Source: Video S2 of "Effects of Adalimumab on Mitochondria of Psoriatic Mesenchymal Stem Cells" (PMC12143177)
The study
The authors isolate mesenchymal stem cells (MSCs) from the skin of psoriatic patients and of healthy subjects, grow them in culture, and examine mitochondrial shape and function with or without the anti-TNF-alpha antibody adalimumab, and under added oxidative (H2O2) or inflammatory (LPS) stress.

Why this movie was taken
It is the control-cell recording for the H2O2 condition. Human MSCs from healthy skin (C-MSCs), not given adalimumab, were transfected with a mitochondria-targeted red fluorescent protein (mito-cherry) and treated with 200 µM H2O2 (the caption says for 1 h). Single panel, greyscale: bright signal is mito-cherry, marking mitochondria. Epifluorescence on a Nanolive 3D Cell Explorer, 60X, shown as a maximum-intensity projection. The printed clock runs from 0 to 76 min over 20 frames, so about 4 min per frame; the methods state acquisition every 2 min. Scale bar 10 µm. The cell type comes from the caption and is not printed in the frames.

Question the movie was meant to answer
Does the shape or arrangement of mitochondria in healthy-donor MSCs change during H2O2 exposure, and if so, how and when?

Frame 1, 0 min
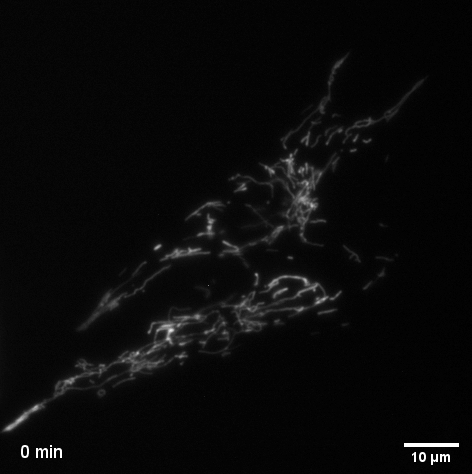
Skin mesenchymal stem cells spread into long spindles, and their mitochondria form a dynamic network. Motors carry the tubules along microtubules, mitofusins and OPA1 fuse them, and Drp1 divides them, so shape reflects the balance of fusion and fission. The experiment tests whether H2O2 upsets that balance. In two other cell lines, 200 µM H2O2 for 1 h fragments the network through OMA1 cleavage of OPA1 (PMC6272060), and Drp1-driven fission can add to this; local, limited mitochondrial peroxide can instead cause transient hyperfusion (PMC10533892). Mito-cherry reports shape and position here, not membrane potential or oxidant level.

At clock 0 the network is still mostly tubular. Many mitochondria are threads several micrometres long, running along the cell axis and packed into bundles in the tapering processes, as expected for transport along microtubules. The two elongated populations belong to two neighbouring cells: the companion refractive-index recording of this field (Video S1) shows two bodies with a dark cleft along part of their border, each with one nucleus containing nucleoli. The upper cell's mitochondria are densest on one side of its nucleus. The lower cell's nucleus fills the dark oval between the two populations, and its mitochondria lie mostly along the far side of that nucleus. Fragmentation is limited: short rods lie toward the upper processes and at the sparse right periphery, and one small ring sits beside the lower process. Because the timing of H2O2 addition relative to this clock is not given, this frame is a starting reference rather than a proven untreated state.

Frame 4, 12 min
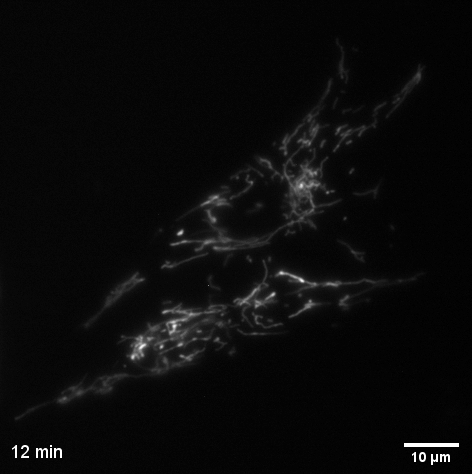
The lower mesenchymal stem cell redistributes its mitochondria more than it fragments them. By 4 min its tail has largely emptied of mitochondria, and a dense knot sits near the tail's base. The knot moves roughly 10 µm toward the cell body by 12 min. At the opposite end, a long thread lengthens into a narrow tract reaching about 15 µm beyond the initial front, mostly between 4 and 8 min. Transport within existing processes explains most of this: the companion refractive-index recording of the same field (Video S1) shows a slender front process already extending past the mitochondria at 0 min, and a thinner tail still in place at 4 and 8 min. The tubules that reoccupy the tail by 12 min therefore return along a process that never disappeared, probably on microtubules.

The upper cell remodels in both directions: tubules beneath its nucleus align into longer strands, while a gap opens toward its lower process and short rods populate the upper branches. Dots appear in the lower cell's knot, where crowding in the projection could mimic fission. Widespread fragmentation is not evident, since unbranched segments keep a mean length near 2 µm in both cells. Without an untreated comparison this redistribution cannot be attributed to peroxide.

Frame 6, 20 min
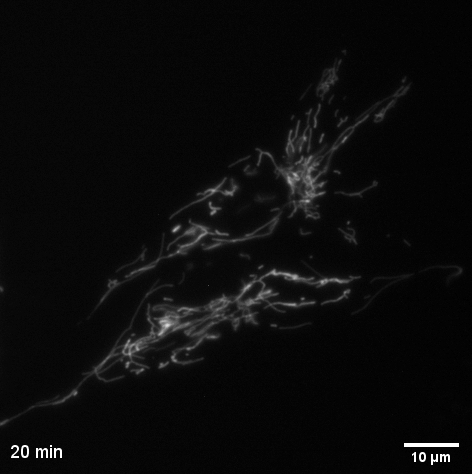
The mesenchymal stem cells are now lengthening and aligning their mitochondria rather than fragmenting them. In the upper cell, tubules bridge the gap toward the lower process by 16 min, forming a nearly continuous tract from beneath the nucleus. Short rods along one upper branch give way to long threads by 20 min, while those in the other remain separate but fan out from a denser juxtanuclear cluster, probably along microtubules radiating from a centrosome. End-to-end fusion could explain the joining, but so could transport that brings tubules into line, since matrix mixing was not tested.

The lower cell's rear knot loosens mainly after 16 min into distinguishable tubules, favouring crowding over fission for its earlier dots. Its tail thread reaches the field edge, a side strand grows from the tail base, and the front tract advances about 7 µm by 16 min, then curls at its tip. Mild peroxide stress can promote hyperfusion in other cells, but ordinary remodelling would look similar.

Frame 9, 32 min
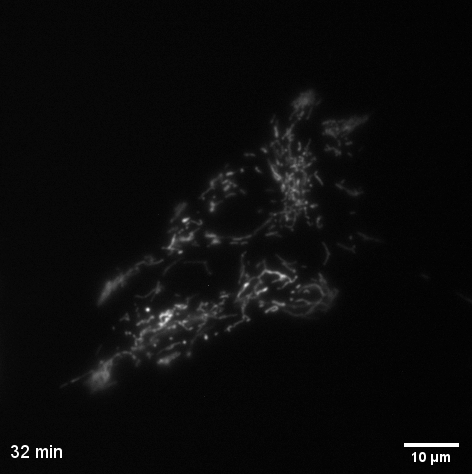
Both mesenchymal stem cells abruptly shift their mitochondria toward fission, then pull in their processes. Between 20 and 24 min the mean unbranched segment falls from about 2.1 to 1.6 µm in both cells and the share of network length in segments over 3 µm halves. Rods and dots appear in sparse regions too, so crowding cannot explain it. Simultaneous breakup in two separate cells suggests a shared trigger: peroxide probably acts through OPA1 cleavage or Drp1 fission, perhaps with calcium entry. Light damage remains possible but less likely alone, because healthy-donor MSCs imaged at the same interval under LPS (Video S4) keep their tubules. The earlier lengthening was therefore transient. Some tubules survive, notably the bright strand in the lower cell's front half and part of the arc beneath the upper nucleus.

Retraction, already begun at 24 min, continues to 32 min. The lower cell's front withdraws more than 20 µm, where tubules curl into an arc as if buckled by shortening, while a few faint mitochondria remain far ahead in a thin process. The companion refractive-index recording (Video S1) shows the cell edges withdrawing at this front and in both upper processes, trailing thin retraction fibres. At the tail the mitochondria draw in, but a flat sheet nearly free of them stays behind, so emptying outpaces any edge withdrawal there. Actomyosin contraction and weakened adhesion are likely, but neither is labelled.

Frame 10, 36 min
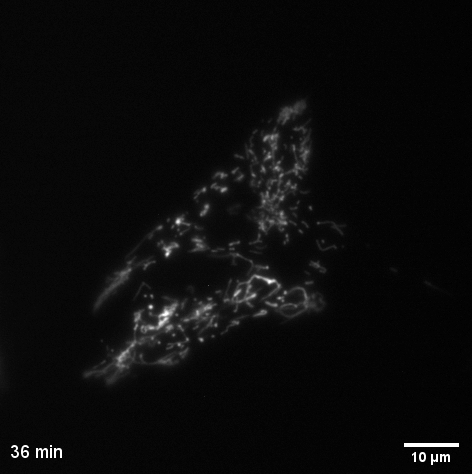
The mesenchymal stem cells are mainly contracting, while fission seems to level off. Mitochondria converge from several sides, which rules out simple field drift: the upper cell's outer branch swings about 7 µm inward beside its neighbour, and faint mitochondria beyond the lower cell's front move inward by a similar distance within a thin process. The juxtanuclear cluster shifts about 3 µm, and the upper nucleus moves with it in the companion refractive-index recording (Video S1), so the cell centre is being pulled along rather than mitochondria gathering at the nucleus. Actomyosin tension on weakened adhesions remains the likely force. Retraction is uneven, since the upper cell's lower process holds its length.

The mitochondria in the lower cell's tail draw in about 4-5 µm, and their hazy mass resolves into tubules, so crowding or defocus explains that haze better than swelling. At the front, long tubules bend into a loop about 5 µm across, much larger than a swollen mitochondrion and consistent with buckling. Short rods still dominate the upper cell, but the lower cell keeps its bright strand and the mean segment stays near 1.5 µm. A branched thread nearly reaches that strand. It follows the rim of the lower cell's nucleus, so it may belong to this cell or only overlap it from the upper one.

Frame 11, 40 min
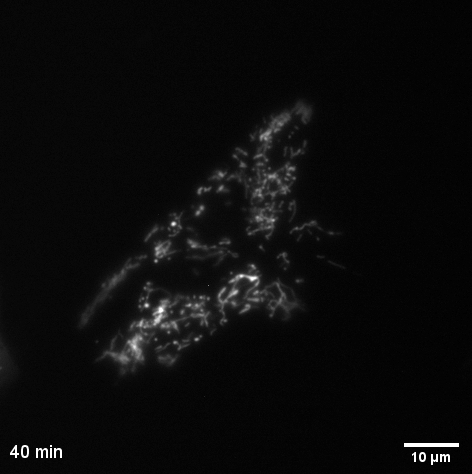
The mesenchymal stem cells keep contracting, but unevenly, and fission now spreads within the lower cell. Its front draws in about 4 µm, leaving retraction fibres in the companion refractive-index recording (Video S1). Mitochondria in its tail also draw in about 3-4 µm, while the flat, nearly mitochondria-free sheet behind them stays spread, so this end is being emptied more than shortened. The faint mitochondria far ahead, if they are the same pair, sweep 13-17 µm inward as their thin process collapses to a fine fibre whose stump ends where the two cells meet. Withdrawal of the process therefore explains the sweep better than dynein-driven transport. The upper cell's lower process does the opposite: its mitochondrial tract lengthens and its tip advances about 4 µm, so this arm remains extended or is re-extending.

In the lower cell's middle, hazy tubules give way to discrete dots and short rods. Fission seems likely, since the mean segment in this cell falls from about 1.6 to 1.4 µm, though refocusing may also have resolved them. The bright strand still survives, and the front loop opens into branched threads, supporting buckling rather than swelling. The thread along the lower nucleus's rim no longer approaches that strand, so their near-contact was brief and gives no evidence of fusion. Peroxide may drive both responses, but light stress remains possible.

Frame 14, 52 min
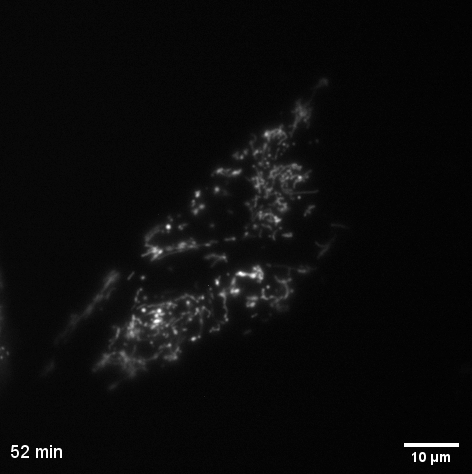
The mesenchymal stem cells stop contracting overall and partly re-extend, while fission reaches the lower cell's last robust tubules. The upper cell's lower mitochondrial tract moves outward, its tip advancing roughly 10 µm. A gap separates its rear from the strand beneath the nucleus by 48 min, so transport along microtubules probably adds to any process extension. Its opposite tip also advances about 6 µm, mostly by 48 min, and the companion refractive-index recording (Video S1) shows a slender, thick-tipped process growing there. The earlier retraction was therefore not a one-way collapse.

In the lower cell, the bright arch holds at 44 min but separates into a compact bar and short pieces by 48 min, probably through fission, though folding contributes to the bar. Across both cells the mean unbranched segment reaches its shortest, about 1.3 µm at 44-48 min, then stays near 1.4 µm at 52 min. Dots persist alongside thin threads, so the fragmentation is incomplete. At 48 min a thin thread skirts the tail-side end of the lower cell's nucleus, which fills the dark oval between the two populations, and only short pieces remain there at 52 min. It is thus probably a perinuclear tubule of the lower cell that divided or moved, not a bridge across an empty space. Continued motility argues that the cells are still energised despite probable peroxide or light stress.

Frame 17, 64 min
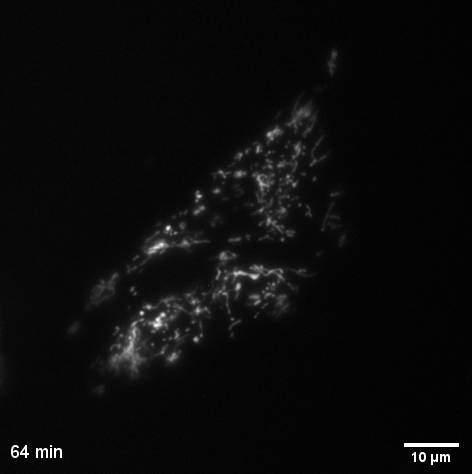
The mesenchymal stem cells keep remodelling rather than collapsing, and some mitochondria become tubular again. In the lower cell the compact bar opens into a sinuous thread joined to the front arc by 60 min, then into a branched strand pointing outward by 64 min. This weakens my earlier reading that it had mainly divided: folding probably explained more of the bar, though renewed fusion could also rebuild it. Bright dots persist in this cell's middle, so recovery is local.

The upper cell's juxtanuclear cluster loosens as rods and short threads spread outward and toward the upper process, probably by kinesin-driven transport. There the tip mitochondria advance about 7 µm by 60 min along a thin continuous tract, which by 64 min leaves only an isolated terminal group. The opposite process behaves differently: its tract rejoins the strand beneath the nucleus at 56 min, then breaks up and its tip draws back about 8 µm after 60 min. Such reversible, process-specific changes fit a stressed but still energised cell.

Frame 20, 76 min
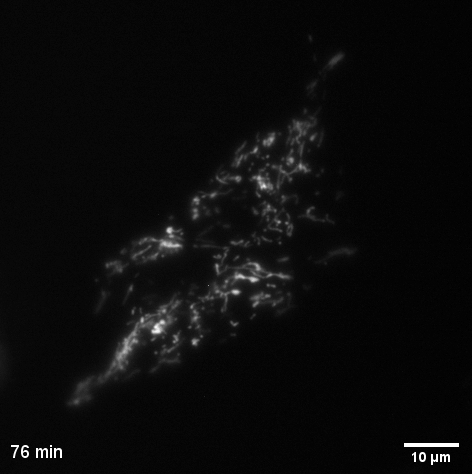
The cells regain some of their shape, but their mitochondria stay largely fragmented. The lower cell re-extends its tail: the splayed mass at its base narrows from 68 min into an aligned bundle that reaches roughly 8 µm farther out by 76 min. The companion refractive-index recording (Video S1) shows a process thickening along a fibre left by the earlier retraction, so mitochondria probably follow microtubules into it. The upper cell's lower process again does the opposite, its terminal cluster drawing in about 5 µm. Threads reappear among the upper rods, consistent with some fusion, but a bright clump of dots in the lower cell persists and the mean unbranched segment is still only about 1.5 µm, against about 2 µm at the start.

A thread appears to link the upper and lower populations at 68 min, shows as pieces at 72 min, and a thin one spans part of the gap again at 76 min. The dark oval it borders is the lower cell's nucleus, and the upper cell has its own nucleus, so these are two closely apposed cells. The thread runs along the nuclear rim, probably within the lower cell and overlapping the upper one in projection; transfer between cells is not shown.

Overall, brief lengthening gave way to fission and retraction near 24-40 min, then re-extension with little return of tubules. Cells usually clear H2O2 through catalase and peroxidases, which could explain the recovery of shape, but only an untreated control would show whether peroxide was responsible.

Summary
Mesenchymal stem cells shape their mitochondria by balancing fusion against fission, and motors distribute them along microtubules through processes held out by adhesion and the cytoskeleton. Two neighbouring cells are present: the companion refractive-index recording of this field (Video S1) shows two nuclei, the lower one filling the dark oval between the two mitochondrial populations. At 0 min the mitochondria are mostly threads aligned with the cell axis. Up to 20 min they remodel and lengthen, with continuous tracts in the upper cell and a thread reaching far along an existing front process of the lower one. Between 20 and 24 min most threads in both cells become rods and dots, and the processes are retracting. Contraction continues to about 40 min, leaving retraction fibres, while the lower tail empties of mitochondria. Fragmentation is greatest at 44-48 min. From 44 to 64 min contraction stops, some tips re-extend and a folded lower strand opens out. By 76 min the lower tail has lengthened and a few threads have reappeared, but fragments still dominate. Cell shape therefore recovers more than mitochondrial shape. Continued movement suggests the cells keep some ATP, although mito-cherry measures neither energy nor oxidants.

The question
Yes, mitochondria change in both shape and arrangement during the recording. The frames at 0 and 20 min show tubular, then longer networks, with unbranched segments averaging about 2 µm. The change is abrupt: the mean falls to about 1.6 µm at 24 min, reaches 1.3 µm at 44-48 min and is only about 1.5 µm at 76 min. Inward withdrawal is clear at 32 and 36 min, and re-extension by 64 and 76 min. The movie therefore answers how and when clearly for this field, but answers whether H2O2 is the cause only partly. Fragmentation fits the response of two other cell lines to the same dose (PMC6272060). Healthy-donor MSCs imaged at the same interval under LPS (Video S4) show no such step, so light alone is a weaker explanation. However, patient-derived MSCs given H2O2, without or with adalimumab (Videos S6 and S10), do not show it either, so the response is not universal. The time of peroxide addition is not given, no untreated recording is shown, and two cells cannot represent healthy-donor MSCs generally.

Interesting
1. Fission and retraction appear together by 24 min. A shared calcium or RhoA/ROCK signal could activate both Drp1 and myosin; RhoA/ROCK regulates Drp1-mediated fission in migrating fly cells (PMC9194559). The coincidence is clear, but the link here is a guess, and four-minute sampling cannot order them. Faster imaging with calcium and membrane reporters, plus separate Drp1 and ROCK inhibition, would test it.

2. The bright strand in the lower cell outlasts the first wave of fission, compacts into a bar around 48 min and extends again by 60-64 min. It may have more fusion activity, less Drp1 or less local calcium. Its survival is fairly certain, the cause is not. Drp1 imaging and photoactivatable matrix GFP would measure recruitment and fusion.

3. Compact bright dots gather in the lower cell's middle by 36 min and remain there at 76 min, while threads return nearby. They could be damaged mitochondria or lysosomal remnants, since mCherry still fluoresces in acidic lysosomes (PMC6961211). The cluster's persistence is fairly certain, but crowding prevents following every dot. LAMP1 labelling, mito-Keima and a membrane-potential dye would distinguish these.

